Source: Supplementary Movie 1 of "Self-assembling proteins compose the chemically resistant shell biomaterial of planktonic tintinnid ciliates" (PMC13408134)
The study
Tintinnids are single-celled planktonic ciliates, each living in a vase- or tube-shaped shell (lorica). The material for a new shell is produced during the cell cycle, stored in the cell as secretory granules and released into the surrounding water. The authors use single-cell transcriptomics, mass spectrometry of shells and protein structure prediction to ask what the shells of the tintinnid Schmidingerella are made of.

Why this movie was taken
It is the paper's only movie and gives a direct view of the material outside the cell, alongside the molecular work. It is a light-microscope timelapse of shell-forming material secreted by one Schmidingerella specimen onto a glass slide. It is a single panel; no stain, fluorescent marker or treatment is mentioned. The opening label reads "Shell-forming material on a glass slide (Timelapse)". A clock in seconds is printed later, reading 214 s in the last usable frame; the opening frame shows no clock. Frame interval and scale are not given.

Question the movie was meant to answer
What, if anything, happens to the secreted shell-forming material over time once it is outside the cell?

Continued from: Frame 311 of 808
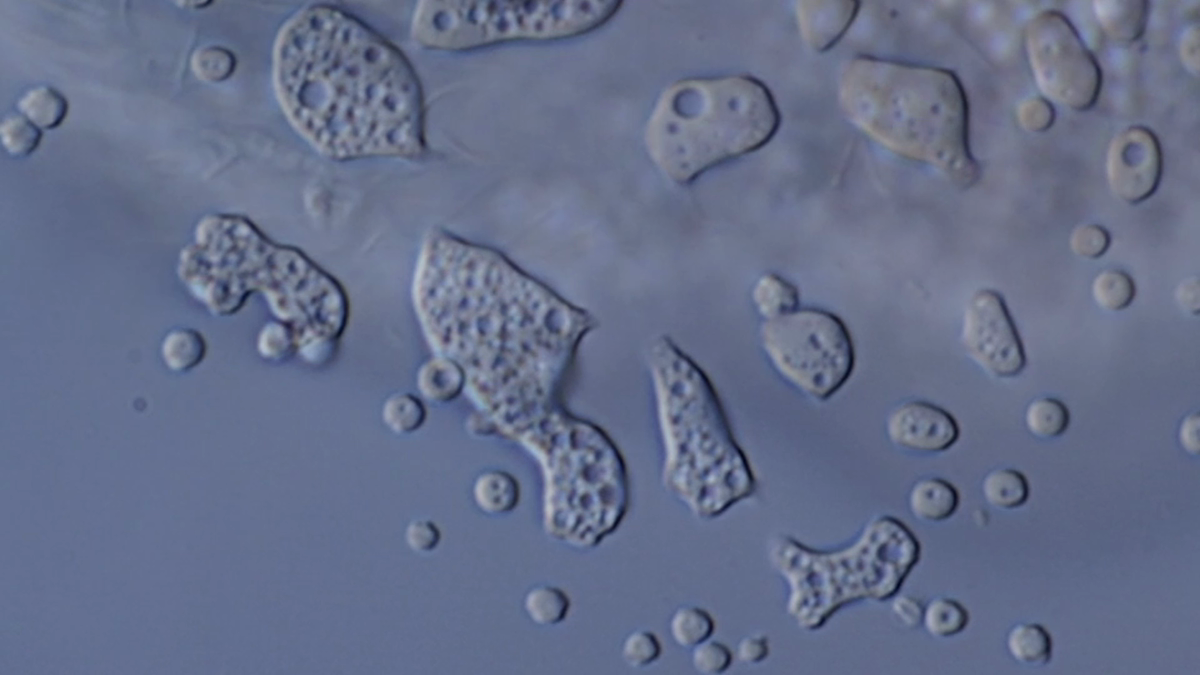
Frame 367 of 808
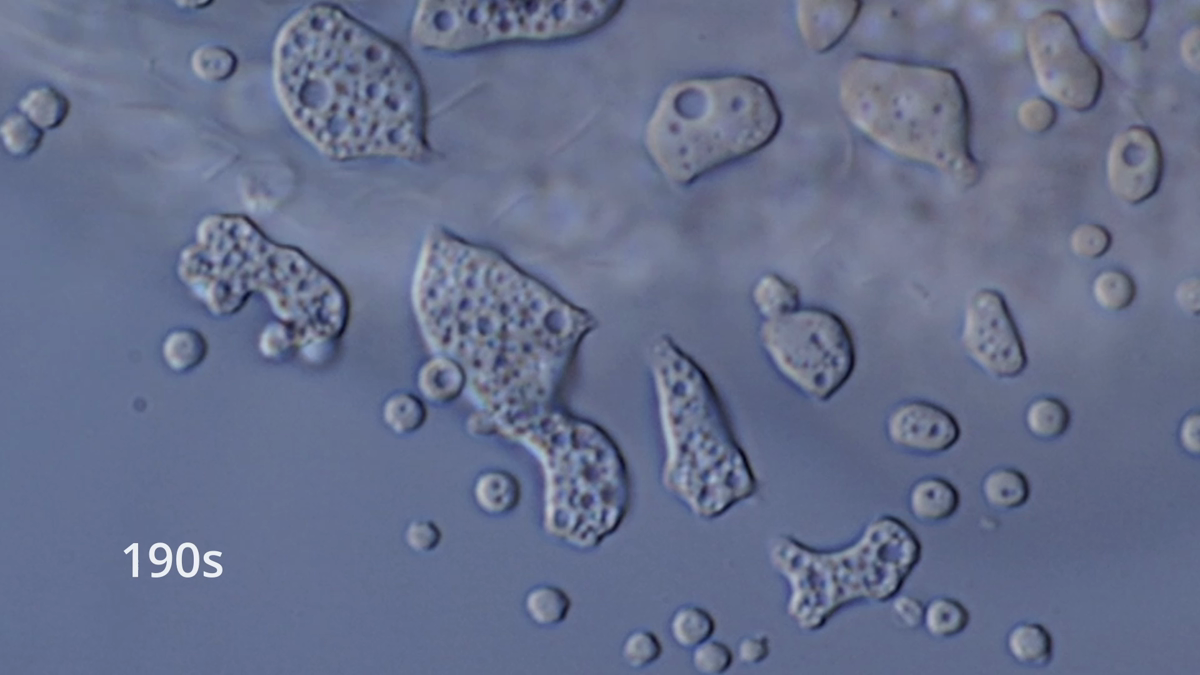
The secreted masses change little between these two states. The long sheet, the three-armed body and the curved body beside the long sheet keep their margins, and only slight widening of the long sheet's upper lobe can be made out, while a pale, loose bead and fine strands near the large upper-left sheet change position. Some real time has therefore passed. Bodies that stay put beside moving debris are probably attached to the glass, which would also help them keep corners that surface tension would otherwise round.

The clock now reads 190 s. If the labels match the states shown, the material has changed more over the past half minute than this last step suggests: since the 159 s state the long sheet's upper lobe has widened by about a tenth, the large cavity in the upper cluster has grown by about a quarter in diameter, and the bead on that cluster's edge has been absorbed. Several short steps make up that half minute, so a small change in one of them is no sign of setting. The ring-shaped granule, the bead knot and the paired granules still touch their neighbours without visibly merging, so contact alone remains insufficient.

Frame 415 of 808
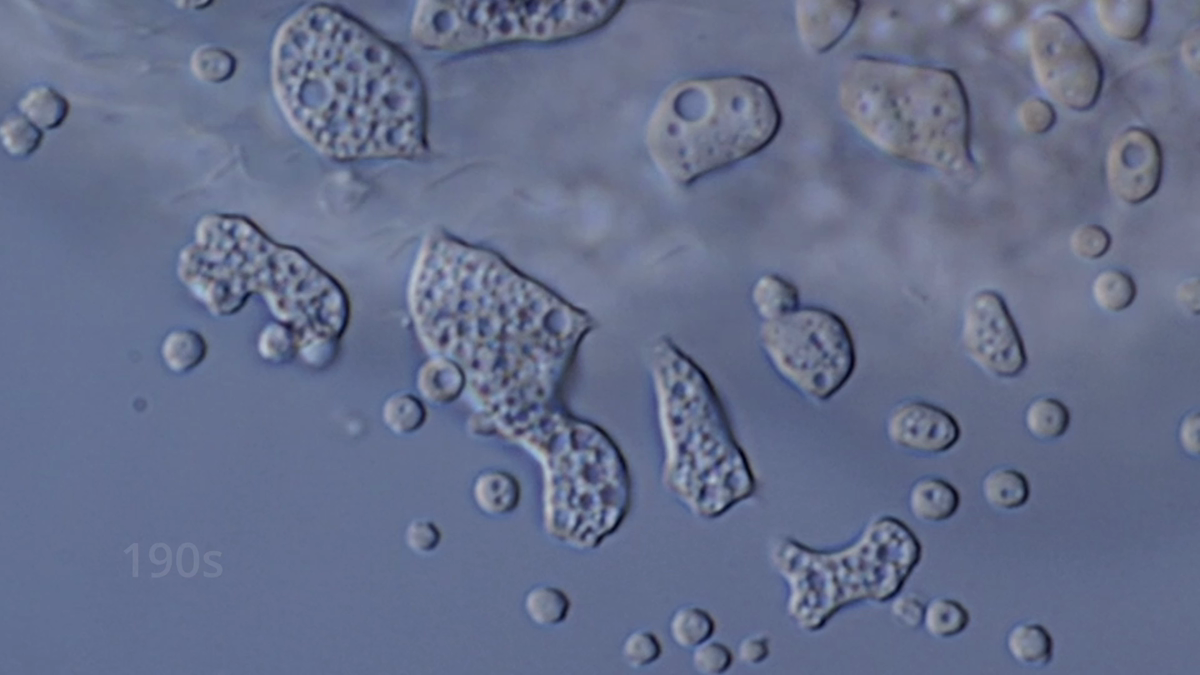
The shell-forming material goes on foaming and smoothing, with no wholesale joining. Pits in the capsule-like body, the small elongated body right of the capped oval and the upper cluster are becoming more numerous and distinct, and the sheet beside the packed mass, nearly clear until recently, is now speckled. These later-merged bodies thus follow the older sheets with a delay.

The bead knot on the oval right of the middle sheet is becoming a rounder, smoother cap, so its beads are probably fusing with one another even though a sharp notch still separates the cap from the oval. This weakens the idea that these beads resist merging and favours a slower or delayed process.

The long sheet's upper lobe bulges slightly further past the ring-shaped granule, whose outline can still be traced. Its other corners hold, consistent with adhesion or stiffness. The pale bead and strands shift much more, so they are loose.

The changes enter only as the 190 s label fades after a held image, so no rate follows. A focus change alters pit contrast, but featureless isolated granules stay featureless through it.

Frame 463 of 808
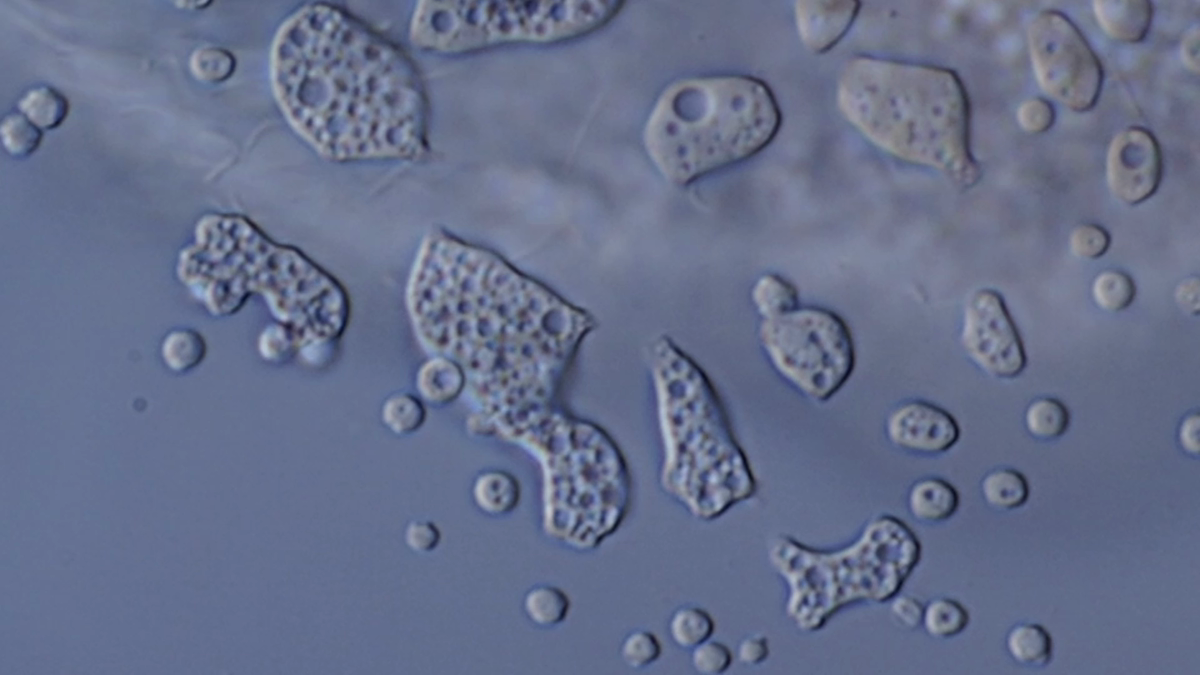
The foam inside the merged bodies is coarsening while their outlines hold almost the same shape. In the capped oval, small pits have enlarged into distinct round chambers, and the upper cluster's large cavity is wider again, with a growing row of smaller cavities below it. The long sheet's upper lobe also edges outward, so the material is still swelling slowly and has not set throughout. The long sheet keeps its neck and corners, and the three-armed body keeps its arms.

The rounded cap on the oval still has a sharp notch at its base and no chambers, so its beads have smoothed together without visibly joining the foaming oval. The ring-shaped granule also keeps its outline. Their surfaces may have set, or they may lie at a different height.

When the later state fades in, the pale bead below the large upper-left sheet and a small bead left of the long sheet's neck disappear, and the fine strands rearrange. These loose pieces probably drifted or left focus; dissolution is not shown. The sheet beside the packed mass shows its small knob more clearly, which may be just sharper focus. No clock is visible, so no rate follows.

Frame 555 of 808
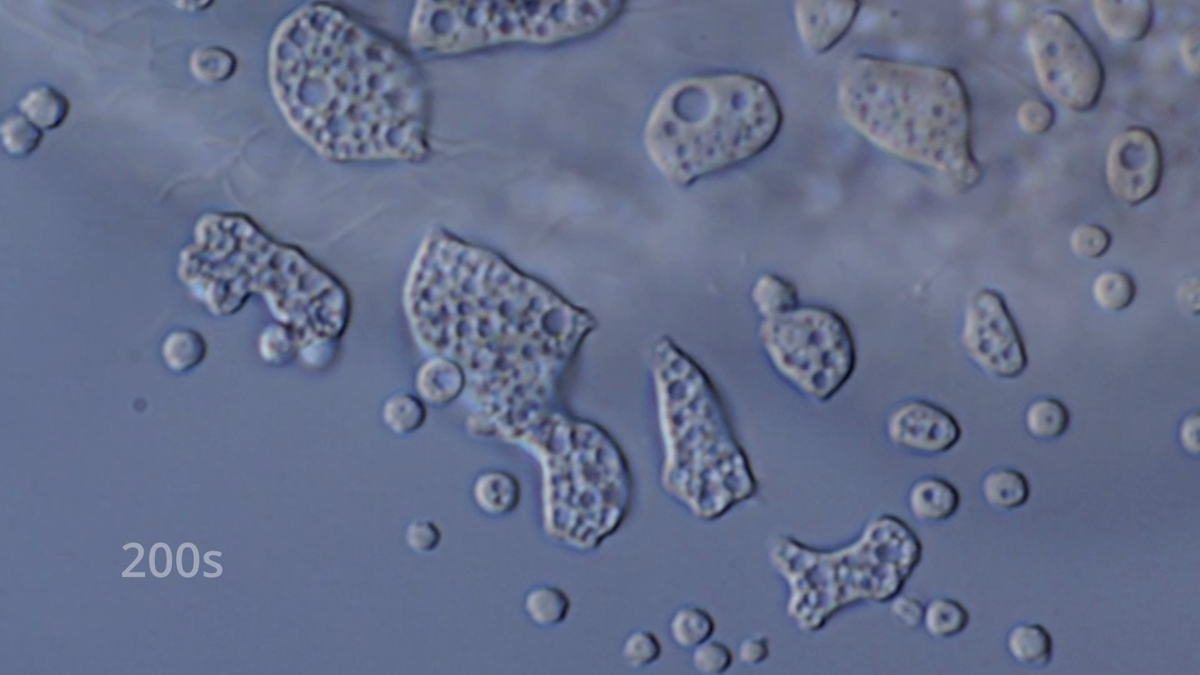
The chambers grow markedly here, although the bodies make no new joins. The capped oval, which had a few small pits, now holds large round cavities nearly filling it, and the capsule-like body, the small elongated body and the sheet beside the packed mass have all become chambered. The long sheet's upper lobe widens a little more and the upper cluster's main cavity enlarges. This is the behaviour expected of a foam whose chambers inflate or merge with one another, while the outer wall stays continuous.

The clock has advanced only from 190 to 200 s. If the labels match the states shown, this growth takes about ten seconds, so swelling is at least as fast now as over the previous half minute and the material is still deformable. The long sheet keeps its neck and corners, the three-armed body keeps its arms, and the ring-shaped granule and the cap on the oval keep their boundaries, perhaps held by the glass.

Loose strands between the large upper-left sheet and the curved body rearrange, and the fine tail at the upper cluster's lower point disappears, while attached bodies stay put. Softer margins show that focus shifted a little, so small changes in the knob beside the packed mass are uncertain.

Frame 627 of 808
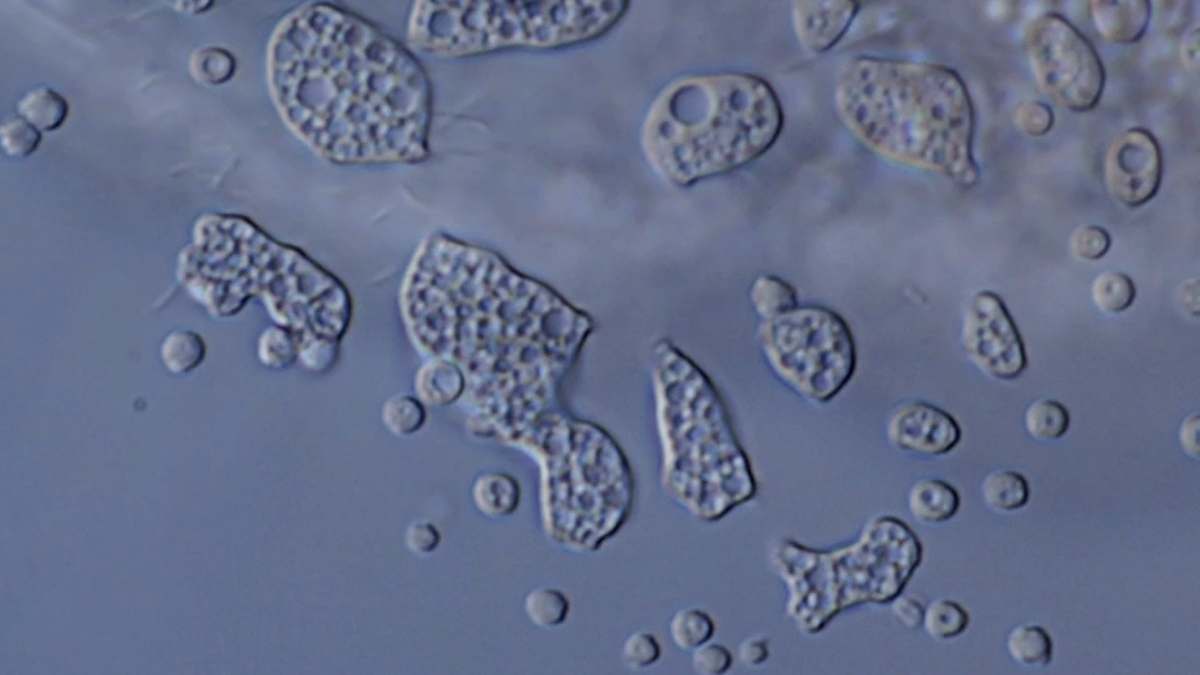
The foamy bodies change only slightly now. The upper cluster's main cavity is a little wider, but the long sheet's upper lobe stays the same width, so swelling may be tailing off. The sheet beside the packed mass has a rounder upper corner nearest the ovals, and its side bulges a little above the small knob. Continued filling of its chambers would push the margin out this way; surface tension acting on a thick fluid, or a different optical section, would look similar. The knob and its concave neck persist.

No new joining is visible: the ring-shaped granule, the cap on the oval and the granules beneath the curved body keep their boundaries. The cap and most small isolated granules still have few or no chambers, while every larger merged body is packed with them, so foaming continues to go with merging or size. The fine strands near the large upper-left sheet rearrange again, consistent with loose matter moving in water around glass-bound bodies. Focus has shifted slightly, which sharpens chamber walls and smooths the scalloped edges seen in the previous state. The 200 s label is gone, so no rate follows.

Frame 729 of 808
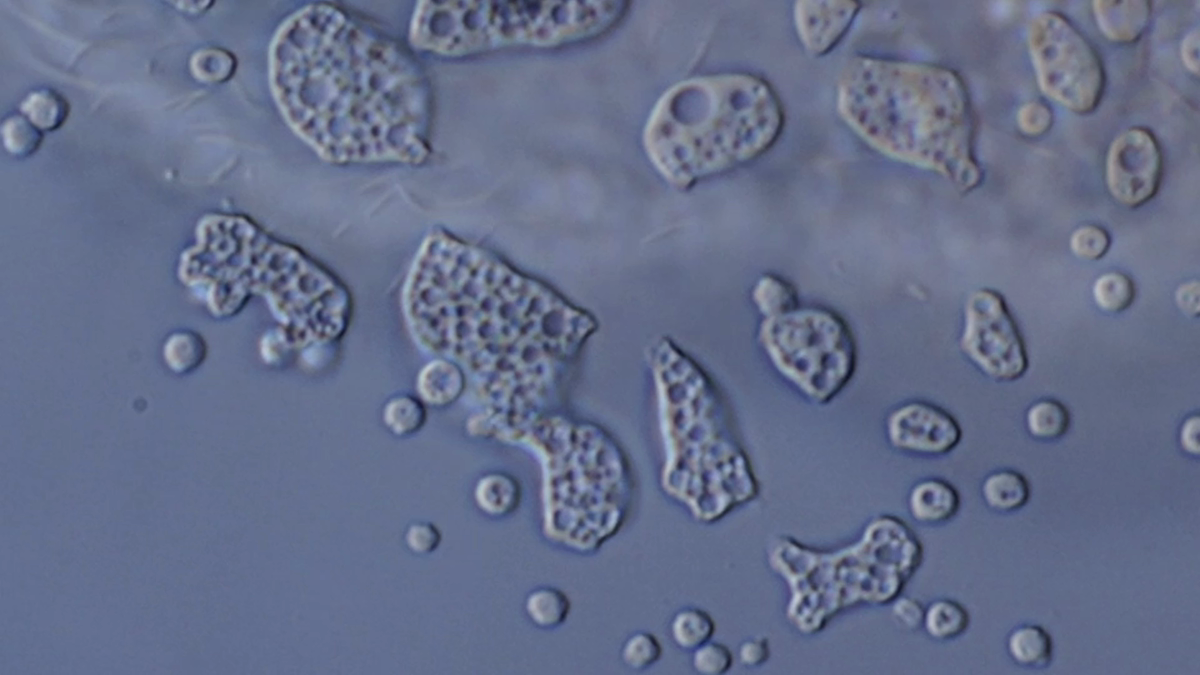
The secreted bodies are now close to rest as a foam: no new joining is visible and the chambers are no larger than before. The apparent shape changes are better explained by a different optical section than by flow. The small elongated body right of the capped oval seems to regain a waist, the three-armed body's arms look more angular, and the wedge-shaped middle sheet has a lobed lower end, but the same outlines were present in the 200 s state and vanished when the focus changed. At this level the edges are scalloped, each bulge holding one chamber, as expected where large chambers press against a thin outer wall. Adhesion to the glass could also hold such an irregular footprint beneath a rounder upper surface.

The pits look darker and closely packed, a contrast change rather than new cavities. The knob beside the packed mass is again distinct and long-necked, so its earlier shortening was probably focus. The capped oval and ring-shaped granule keep their boundaries. Only the fine strands clearly rearrange, as loose matter would. No clock is visible, so hardening remains untested.

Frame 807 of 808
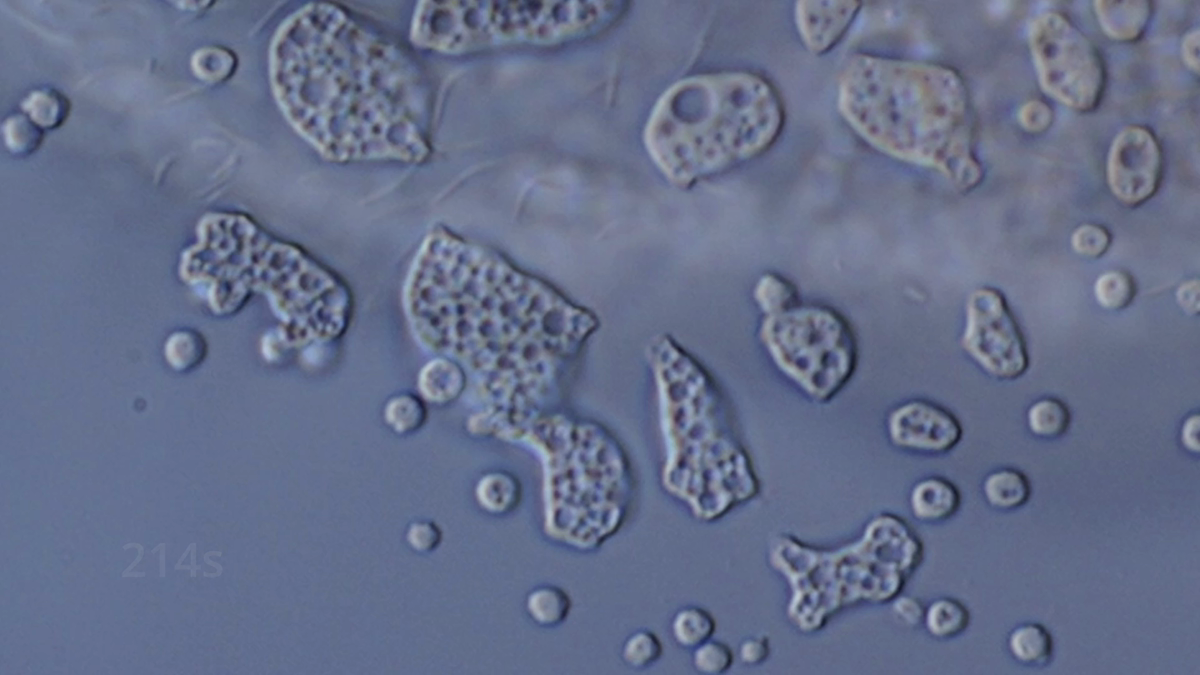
The shell-forming material ends this movie nearly at rest, as separate foam-like bodies rather than one continuous film. The clock reads 214 s, so if the labels match the states shown, about 14 s have passed since the 200 s state without new joining and with only a few per cent more width in the long sheet's upper lobe. The ring-shaped granule, the capped oval and the granules under the curved body keep their boundaries. The strands rearrange again, then everything stays fixed while the label shows; that final stillness is a held image and cannot demonstrate hardening.

Across the movie, then, the material passes through two overlapping stages without a visible cell. Granules first merge and smooth, mostly before 159 s, which shows that the released material is cohesive and initially fluid. The merged bodies then fill with chambers, which multiply, enlarge and widen the bodies, clearly up to 200 s and little afterwards. Small isolated granules gain few chambers or none. The final texture resembles the chambered wall of the finished lorica, which in this genus has chambers of 0.5–2 μm (PMC12235346). Persistent corners and unmerged contacts fit adhesion, high viscosity or gradual setting. Shaping a lorica probably still requires the cell.

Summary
Tintinnids release stored granules as lorica building material, and on this slide that material reorganises with no cell visible in the field. At 46 s it is mostly smooth granules, dumbbells, beaded clusters (probably granules broken into subunits) and branched sheets with few pits. By 159 s many touching bodies have merged: the upper cluster is one sheet around a round cavity, and waists and lobes have been drawn in, as in a viscous, cohesive fluid.

Merged bodies then turn into foam. Cavities appear in the oldest sheets before 159 s, later in newly joined bodies, and they multiply and enlarge. The upper cluster's main cavity grows about one and a half times in diameter between the 159 and 200 s states. The long sheet's upper lobe widens by about a fifth between 159 and 214 s, with little of this after 200 s. Focus changes reverse pit contrast, but granules without chambers stay featureless through them, so focus cannot explain the increase. The movie is a series of held images joined by cross-fades, so only the labelled times can be used.

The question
The movie answers this clearly in outline. Outside the cell, the material merges, then progressively fills with chambers and swells. Frames 1, 117 and 265 show the joining; frames 1, 265, 463 and 807 show the foam developing, especially in the long sheet, the capped oval and the small capsule-like body, which goes from unpitted to chambered. An earlier study of *Schmidingerella* reports the same sequence and a finished wall with chambers of 0.5–2 μm (PMC12235346), and the finished wall has at least 4.5 times the volume of the stored material (PMC11853588). The wall texture can therefore arise by self-organisation, while overall lorica shape probably needs the cell: its lateral cilia move the material and are thought to help granules fuse (PMC12235346). The movie does not show hardening, composition or what fills the cavities, and it covers one specimen without replicates.

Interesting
First, foaming goes with merging or size: merged bodies become densely chambered, while most isolated granules keep none to a few pits, as also reported elsewhere (PMC12235346). I am confident of the pattern, not the cause. Phase separation, seawater entry or different granule contents could explain it. Comparing large unmerged granules with small merged pairs, with a water-soluble dye, would separate merging from size.

Second, the long sheet's upper lobe widens as its chambers multiply, and edges become scalloped around single chambers. Seawater entering the chambers has been proposed (PMC12235346), although spreading on glass could also widen the lobe. My confidence in swelling is moderate, since only outlines are visible. Volume measurements, non-stick surfaces, altered osmolarity and micro-indentation over time could test it.

Third, touching bodies do not all merge: the capped oval keeps a notch and the ring-shaped granule its outline, while others join. Age-dependent setting, different granule types or overlap at different heights are possible. My confidence is low to moderate. Pairing granules of known age, with 3D imaging and protein labelling, would test this.

